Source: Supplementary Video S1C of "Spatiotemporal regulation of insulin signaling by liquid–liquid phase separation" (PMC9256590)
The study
The authors ask whether components of the insulin signalling pathway can undergo liquid–liquid phase separation. They test candidate proteins in living cells with a blue-light-responsive system, and examine some further as purified proteins and in cells given insulin.

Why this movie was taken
It is one of four example movies (a–d), each showing a different insulin-related protein in the same light-induction test. Here the protein is human IKKα, fused to GFP and to Cry2PHR, a plant light-sensitive domain that can self-associate in blue light (optoIKKα), and expressed in Cos-7 cells (African green monkey kidney fibroblast-like cells). The cells are exposed to blue light. Green is the GFP on the fusion protein, so it shows where optoIKKα is; no other structure is labelled. Single panel, live fluorescence imaging. The printed scale bar is 25 µm. No clock is printed, and the frame interval and the moment the light was switched on are not stated.

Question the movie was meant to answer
Does the distribution of optoIKKα in the cell change under blue light, and if so, how and over what course?

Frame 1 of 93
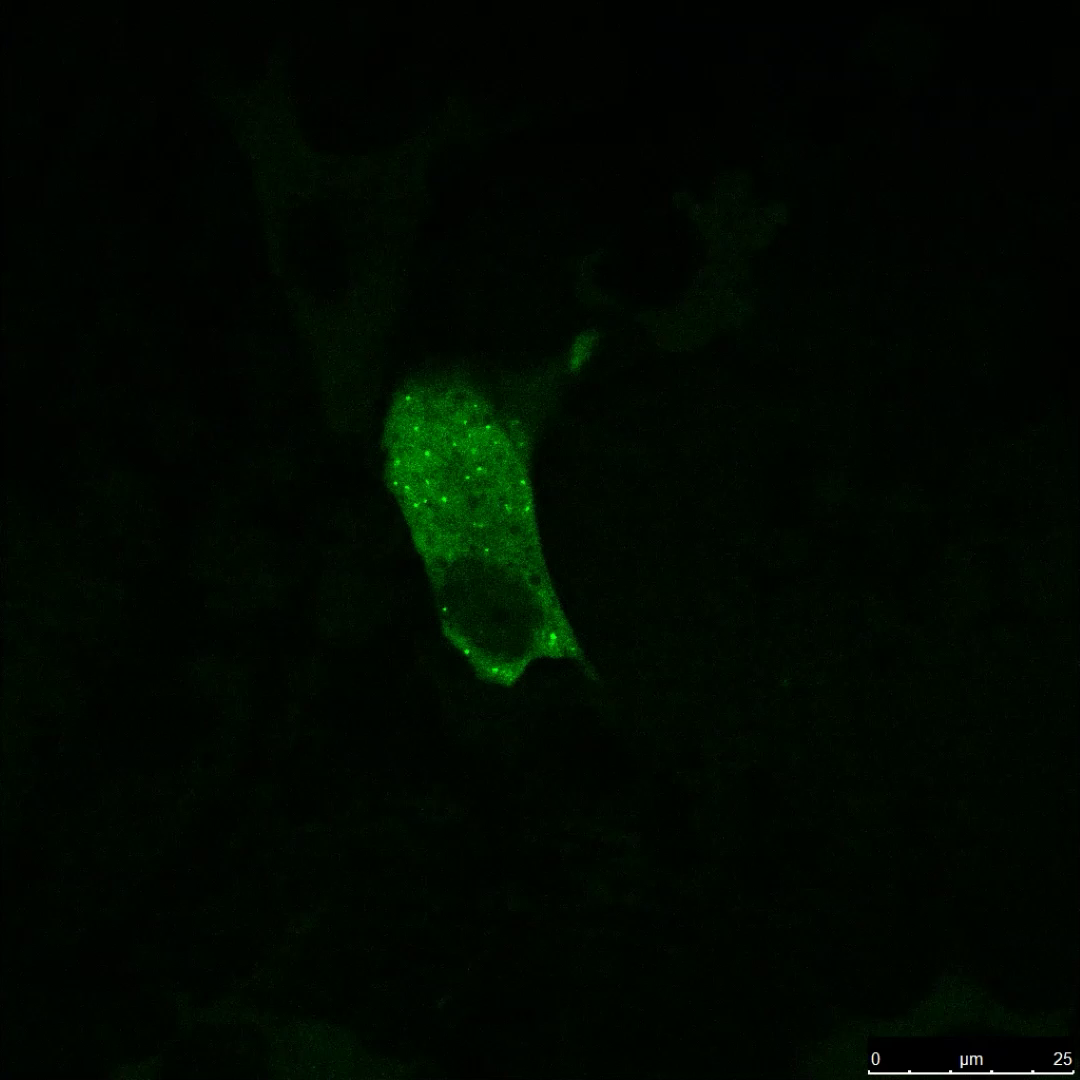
The system is a Cos-7 cell carrying optoIKKα, a kinase made light-sensitive. IKKα normally works with IKKβ and the scaffold NEMO, as a dimerising kinase that drives NF-κB signalling; IKK activity has also been linked to serine phosphorylation of insulin receptor substrates, which dampens insulin signalling. Blue light excites the flavin in Cry2PHR and lets the domains self-associate, raising the local valency of the fusion. The test is whether IKKα, given that push, gathers into condensates, and whether these behave like liquid.

At this point most optoIKKα is still dispersed through the cytoplasm of one strongly expressing cell. It is largely kept out of the nucleus, the dim oval near the narrow end, and from small round dark spots that are probably vesicles or lipid droplets. Yet a few dozen puncta, well under a micrometre to about one micrometre across, already stand out in the cytoplasm, with somewhat larger ones crowded beside the nucleus. They may be early light-induced clusters, since the light used to excite GFP can also activate Cry2, or assemblies formed earlier by overexpression; one frame cannot separate these, or show liquidity. Faint neighbouring cells, apparently expressing far less, show no clear puncta, consistent with a concentration dependence.

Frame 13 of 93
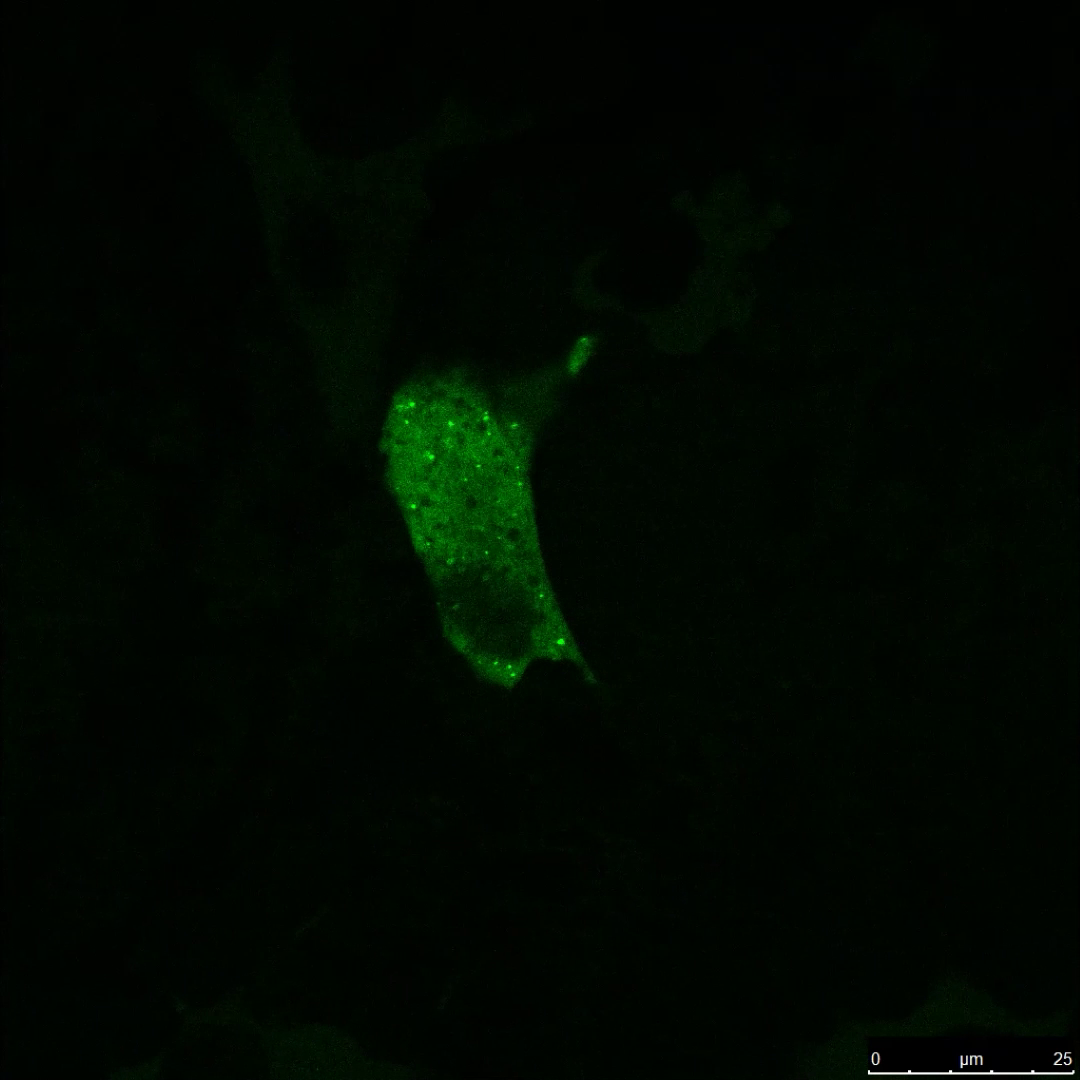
OptoIKKα has not yet moved on a large scale into condensates. Most of it is still dispersed through the cytoplasm, and the puncta are no more numerous than before, perhaps slightly fewer in the broad part of the cell. If blue light is already acting, Cry2 self-association has so far not drawn down the soluble pool appreciably.

The puncta themselves are mobile: their pattern rearranges while the cell outline stays nearly fixed, as expected for small assemblies that diffuse or are carried by cytoplasmic movement. Beside the nucleus, near the thin tail, a crowded group now appears as one compact bright body with fewer companions. Those assemblies may have coalesced, but no contact and merging was resolved.

The optical section has probably shifted, since the nuclear edge has softened, spots now overlie it and more dark vesicle-like spots are visible, so individual appearances and losses cannot be read as assembly or dissolution. The faint neighbours still show no clear puncta.

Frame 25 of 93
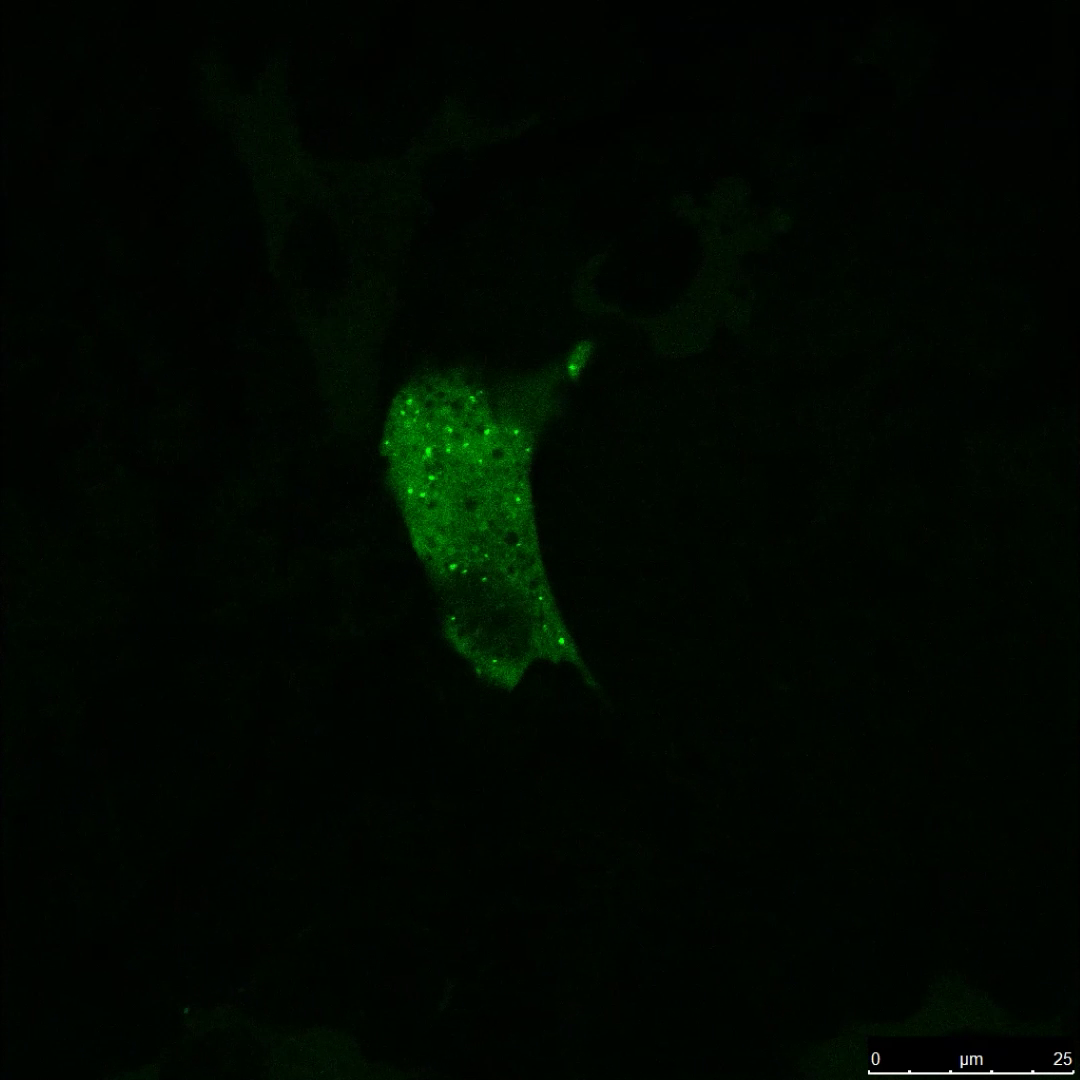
OptoIKKα is starting to collect into more conspicuous assemblies, though most of it stays soluble. Across the broad cytoplasm away from the nucleus, puncta become brighter, mostly late in the interval, while their number hardly changes: total punctate signal rises by about a quarter and the brightest class gains a few members. This fits light-activated Cry2 domains linking IKKα into clusters that recruit more fusion protein from their surroundings. The diffuse cytoplasmic signal has not fallen, so the transfer is small or the pool is large. The slim, isolated tip of the protrusion also gains a distinct bright focus, suggesting that clustering does not need the perinuclear region.

The gain is uneven: fewer puncta are in view at the narrow end beyond the nucleus, and punctate signal had dipped and recovered before this rise, so movement through the optical section probably accounts for some of the change. The compact body near the tail persists with fluctuating brightness. Puncta keep changing position, but no fusion can be followed, so growth by capture and by coalescence both remain possible, and liquidity is untested. The faint neighbours remain largely diffuse, apart from one small spot at the edge of one cell.

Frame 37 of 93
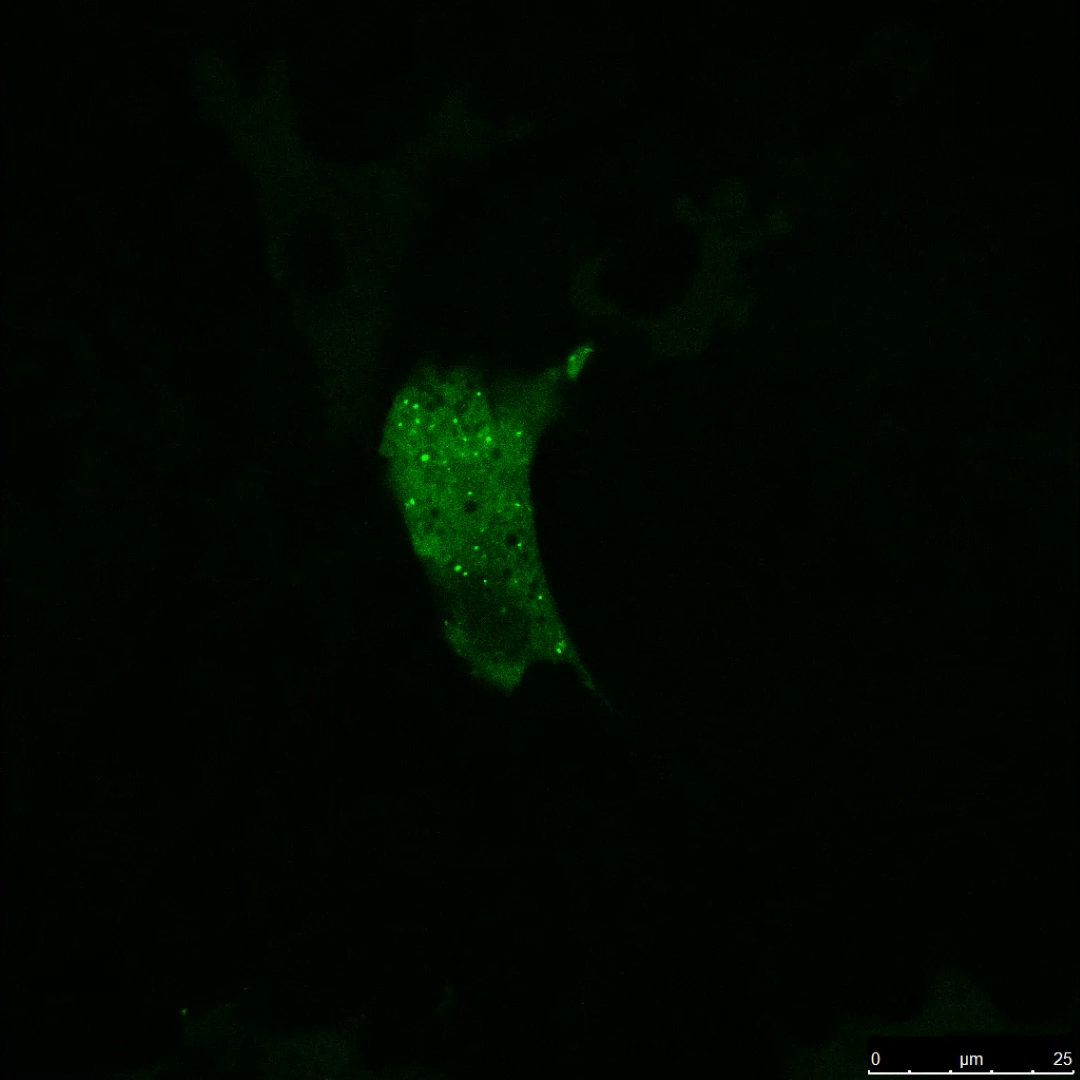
OptoIKKα appears to have reached a near-steady distribution: the puncta are about as numerous as before, and most of the protein still lies between them. Total punctate signal sags early in the interval and then recovers, so the last gain was not built upon. The diffuse cytoplasmic signal is only about 3% lower, and the in-focus bodies of the two nearest faint neighbours have hardly dimmed, so the movie gives no sign here of strong photobleaching or of the soluble pool being drawn down. If Cry2 is already activated, its clustering of IKKα may be close to balance with dissociation, or limited by weak IKKα self-attraction.

The assemblies stay mobile and separate. The bright body near the tail alternates between one spot and two close ones, ending as a pair, which suggests neighbours that approach and part, or overlap in depth, rather than lasting fusion. An elongated focus in the broad cytoplasm ends compact and round; rounding after coalescence is possible, but reorientation would look similar.

The tip focus noted earlier was not lasting: it faded into a more even signal with smaller bright patches, so it is weak evidence for local clustering.

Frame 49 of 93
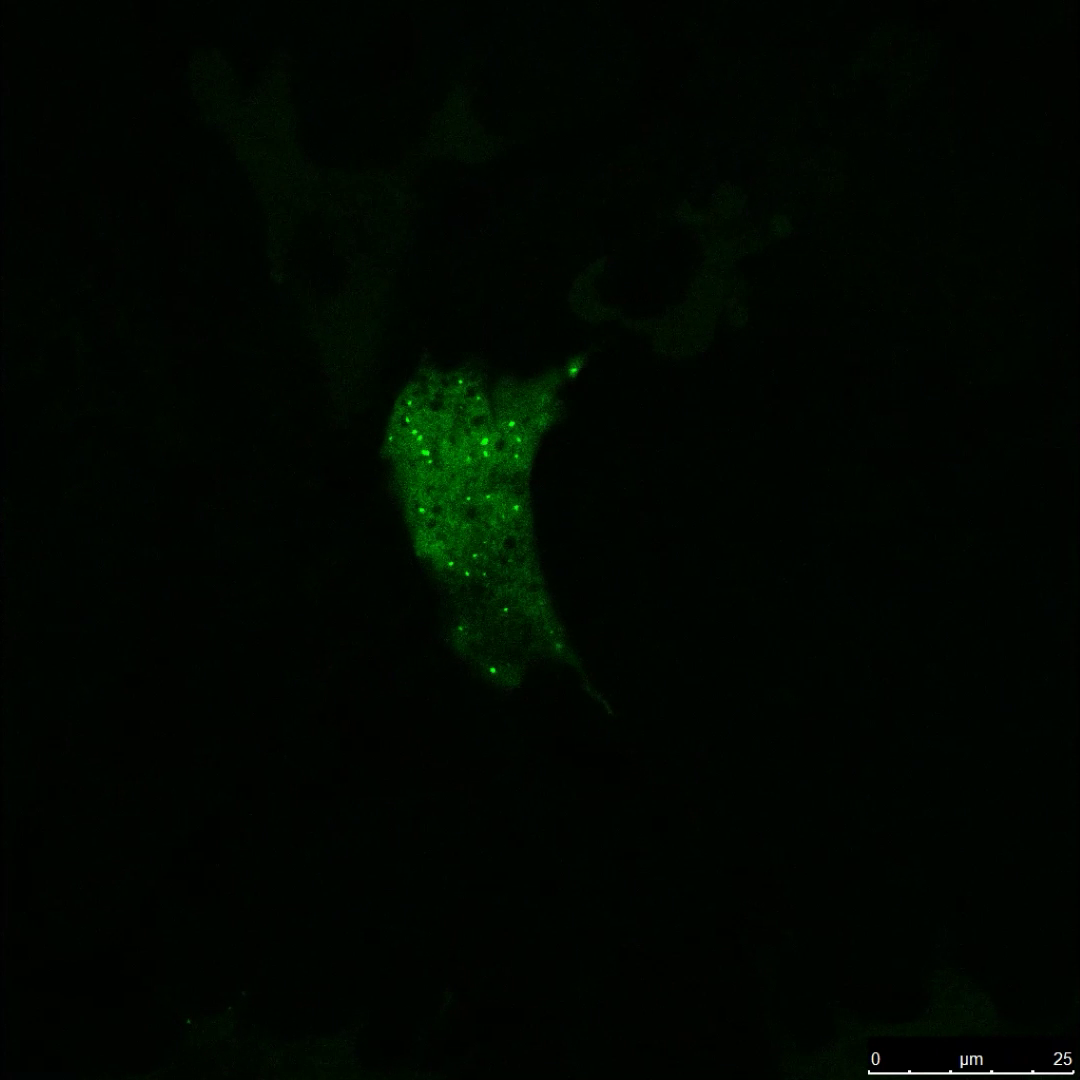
OptoIKKα still partitions between a large soluble pool and a few dozen small puncta, but the sites holding the brightest assemblies are turning over. The pair near the tail fades early in the interval and leaves only dim spots, while later a new punctum appears and brightens in the cytoplasm beyond the nucleus. Dissolution and fresh clustering could produce this exchange, but so could movement through the optical section. The less distinct nuclear shadow, the better-defined tail, and a wedge of cytoplasm darkening at the concave margin make such movement likely.

In the broad cytoplasm, several puncta now stand out more sharply, including a row along one margin, without a rise in number. Total punctate signal is up by roughly a sixth and the soluble signal down by about 7%. The assemblies hold so little of the protein that their gain covers only a small part of that loss, which the shifting section explains better. Any net recruitment by Cry2 therefore remains modest. No fusion can be followed.

At the protrusion tip, a bright focus returns as the surrounding patch shrinks. optoIKKα may be clustering there again, although the tip retracting or leaving focus would also change its shape. The faint neighbours stay largely diffuse.

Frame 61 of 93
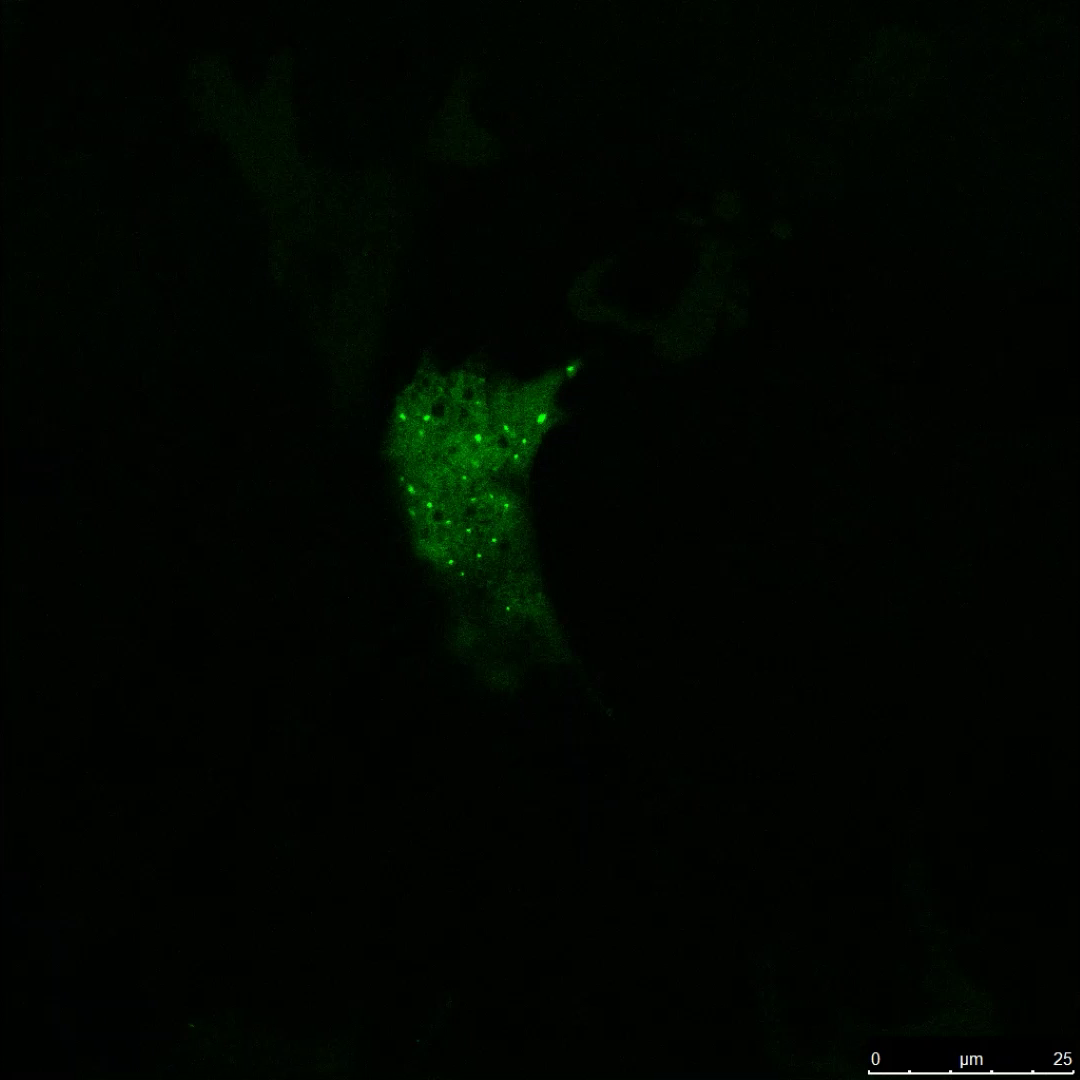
OptoIKKα now gathers into larger assemblies in the broad cytoplasm, with their number there nearly unchanged. At the base of the protrusion, where no bright punctum stood, a small one appears early, brightens quickly and persists to the end as one of the cell's brightest bodies. It could have grown by recruiting soluble protein or merging with neighbours, or been carried into the section. In the central cytoplasm, two puncta about 1.5 µm apart are followed by one elongated body, about 1.3 by 0.8 µm, and then by a round one about 0.8 µm across. That is the order expected when liquid-like bodies touch, fuse and relax, although a dimmer spot reappears nearby, so the pair may instead have overlapped and parted; the round body later looks smaller. The row along the margin breaks up into fewer, brighter spots.

The narrow end abruptly loses its peripheral puncta and much of its diffuse signal, and the concave margin darkens further. One faint neighbour's nuclear outline shrinks and other neighbours fade at their edges, so the optical section has moved across the whole field rather than the clusters dissolving. That shift also explains most of the roughly 11% fall in soluble signal. The pool remains large and the neighbours essentially diffuse, apart from tiny spots, so any condensation still involves a modest fraction of optoIKKα.

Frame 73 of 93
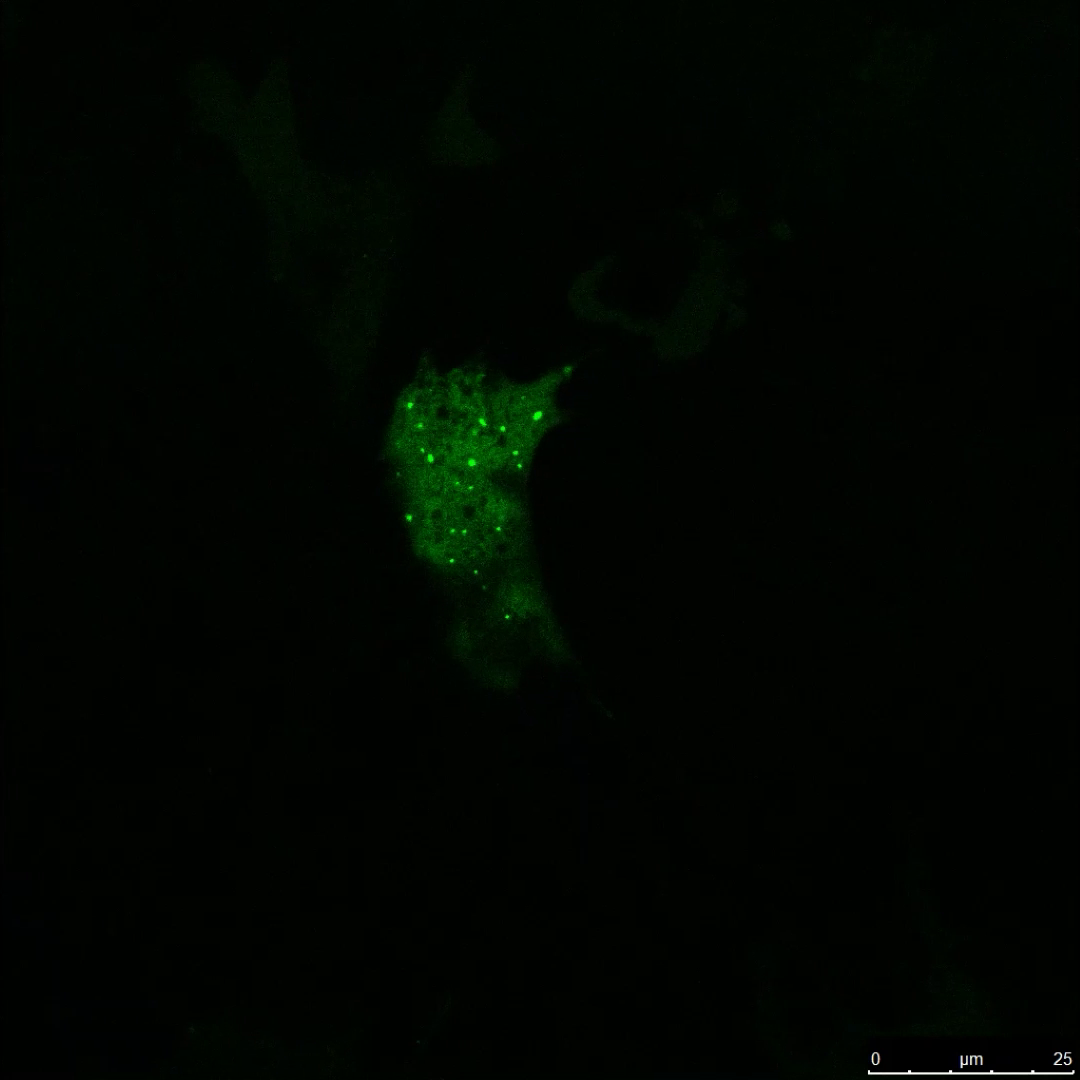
OptoIKKα stays split between a large soluble pool and mobile puncta, but the puncta are now fewer and contacts between them are more visible. Midway through, bodies in the central cytoplasm and near the margin opposite the protrusion come to lie against one another. By the end the marginal group has separated into spots of unequal size, while a bright, round body about 0.8 µm across sits below what remains of the central doublet. A dimmer punctum already stood at that place, about 3 µm from the doublet. It may have taken up a member of the doublet, but it could equally have brightened where it was by capturing soluble protein or by coming into focus.

The body at the base of the protrusion persists at just under a micrometre, making a brief passage through focus less likely. Clear puncta in the broad cytoplasm fall by about a quarter, while the brightest ones and the total punctate signal hold nearly steady. This is the clearest hint of coarsening so far, in which small assemblies are lost and large ones kept. The tip focus weakens again. Diffuse signal falls by only about 4%, so any growth is probably mostly redistribution among existing assemblies. One neighbour keeps a tiny, faint spot but remains otherwise diffuse.

